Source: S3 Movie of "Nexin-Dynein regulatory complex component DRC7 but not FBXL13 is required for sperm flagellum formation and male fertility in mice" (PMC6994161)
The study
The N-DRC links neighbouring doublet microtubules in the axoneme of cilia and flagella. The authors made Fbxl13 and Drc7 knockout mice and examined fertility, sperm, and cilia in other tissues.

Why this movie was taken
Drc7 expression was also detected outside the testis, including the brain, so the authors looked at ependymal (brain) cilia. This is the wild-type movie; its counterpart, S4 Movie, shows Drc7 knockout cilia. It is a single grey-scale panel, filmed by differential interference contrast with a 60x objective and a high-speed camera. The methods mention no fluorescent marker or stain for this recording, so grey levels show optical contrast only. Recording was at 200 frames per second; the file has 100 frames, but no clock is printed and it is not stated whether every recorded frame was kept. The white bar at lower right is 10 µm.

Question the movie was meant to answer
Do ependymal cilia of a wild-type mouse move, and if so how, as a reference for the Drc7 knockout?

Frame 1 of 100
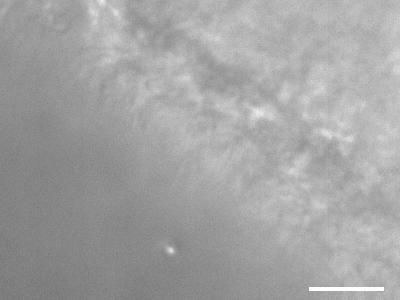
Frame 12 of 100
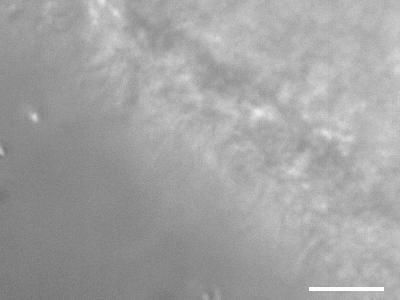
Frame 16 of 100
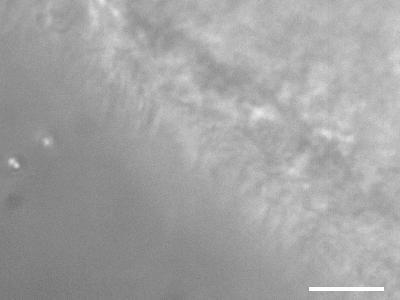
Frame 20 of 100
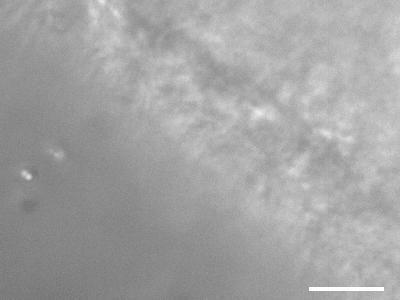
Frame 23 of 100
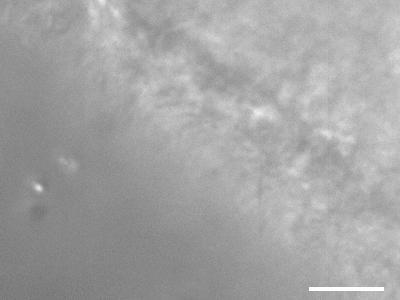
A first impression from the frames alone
Most drifting bodies pass through focus in the same order, so the stream probably crosses the focal plane. Seen: most bodies follow parts of one sequence as they go downstream: diffuse dark spot, sharp bright-and-dark body, compact bright spot, then comma or widening ring. The first body is sharp at frames 1-3 and a ring by 6-9. The next is bright at 6-17, a comma at 23-26 and a large faint ring by 32. A dark blur at 12-26 is sharp by 46 and bright by 54-61. The dim fringe body is a blur at 37-54, sharp at 60-66 and bright at 68-70. One outer body (frames 60-79) may break the rule. Known: DIC images of a small body differ above and below focus. Inference: the flow has a steady component along the optical axis. In-plane speeds would then be underestimates, and a beat plane tilted out of focus could explain shafts that vanish in mid-stroke. The notes treat depth as a random nuisance, not a consistent direction.

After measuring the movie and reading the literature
Brain-cilia flow is tilted through the focal plane
In one normal-mouse film, six of seven bodies carried past beating brain cilia clearly change their optical look in one order (one of them also runs backward for a while), and in one knockout film seven of seven follow the opposite order, so each current probably runs at a slant through the plane in focus, most likely because of how the tissue piece lay.

What could not be tested comes first: there is no bead focus series, no second film per genotype, and no followed cilium shaft. Depth is therefore inferred, its direction is unknown, and the idea that a tilted beat plane hides shafts stays untested.

Side-view films of ependymal cilia also record the fluid, because loose bodies drift past the tips. The first reader saw them pass through focus in one order. In the wild type this holds clearly for six of seven tracked bodies (the seventh is weak), assembled from overlapping segments. D and E go from dark disc to two-tone to bright; A, B, C and H go from bright to comma or ring. Matching these bodies frame by frame to one another gives rank correlations of 0.81-0.99 for the bright-to-ring half, including H, the suspected exception. The real exception is E: after frame 70 it runs back through the series while returning toward the cilia, then leaves in the usual order. Two bodies among the cilia show no steady order.

The knockout film gives a cleaner series in reverse: ring, bright, two-tone, dark disc in five of five bodies that cross focus, and two that enter dark and widen. Tissue focus is stable in both films. The two-tone axis points the same way in both, within about ten degrees, so a switched contrast setting is unlikely to explain the reversal. Direct matching between films gave mixed results: negative as expected for D and E, strongly with two templates but weakly with two others, and positive for H with two templates. I therefore rest the reversal on the visible series.

Defocus from movement along the optical axis explains this best. Tumbling does not give a reversible series with widening rings, and settling is too slow and could not go both ways. From three ring tracks I estimate tens of micrometres per second along the axis against 100-170 in plane, so in-plane speeds would be about 5-10% low (inference). The component is not uniform: E reverses, H's ring hardly grows, D is flat at first and KO5 pauses.

The opposite sign suggests how each piece lay rather than cilia or DRC7, but one film each cannot show that. The paper says only that motility was not impaired; S5, S6 and Fig 1 show no flow. The nearest paper opened tracks beads at airway edges and keeps only near-vertical edges and straight paths. What is new is just this instance: a useful caution for measuring flow from these films, otherwise ordinary.

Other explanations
(1) Focus or stage drift: excluded by stable tissue and by neighbours at different stages in one frame; <1%. (2) Tumbling: may add to the elongated bright look in WT, but KO bodies are round, rings widen or shrink steadily, and the order repeats; about 5% as main cause. (3) Sedimentation: far under 1 um in 0.25 s (general knowledge) and of opposite sense in the two films; <3%. (4) Optical sign differing between films, so that WT and KO only look opposite: tested now; two-tone axis is the same within about 10 degrees in 8 bodies. Only a double change (index and prism bias both reversed) would escape; about 4%. It would not remove the depth component. (5) Genotype effect on flow direction: one film each, cannot be excluded; about 3%. (6) Random depth wandering: unlikely with 7 of 7 in KO and 6 of 7 in WT, but bodies share one flow and one half second, so they are not independent samples; about 5%.

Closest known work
Nearest opened: PMC5510807 (passages): beads tracked at ciliated edges seen side-on; it keeps clusters whose surface is essentially vertical and beads on straight paths; airway cells. Same: edge-on view, particles as flow markers. Different: no depth readout. PMC5510810 (passages): companion model assumes two-dimensional flow. PMC3555703 (passages): ependymal cilia beat within one plane; no flow depth. PMC11870595 (opened, but my search words hit only its reference list): abstract reports a mosaic of ventricular microflows. Abstract only: PMC9719552 (label-free 3D particle tracking), PMC11910659 (Drc1-4 and Drc7 knockouts). What is left as new is only this instance: the opposite depth order in these two films.

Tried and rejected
Centre-grey score in WT: fails for two-tone bodies and where D passes under C (f25-36). Cross-film matching: mixed signs (listed in the details), so not used as main evidence. KO6 as template: ring phase clipped at the image edge. Disc half-radius in KO2, KO4 and KO6 after focus: mostly quantised or still deepening, so uninformative. Ring fits for WT C, H and E and KO4 f24-27: small change or too faint. B ring after f40: unstable fit. Absolute direction and calibrated axial speed: need a bead stack.

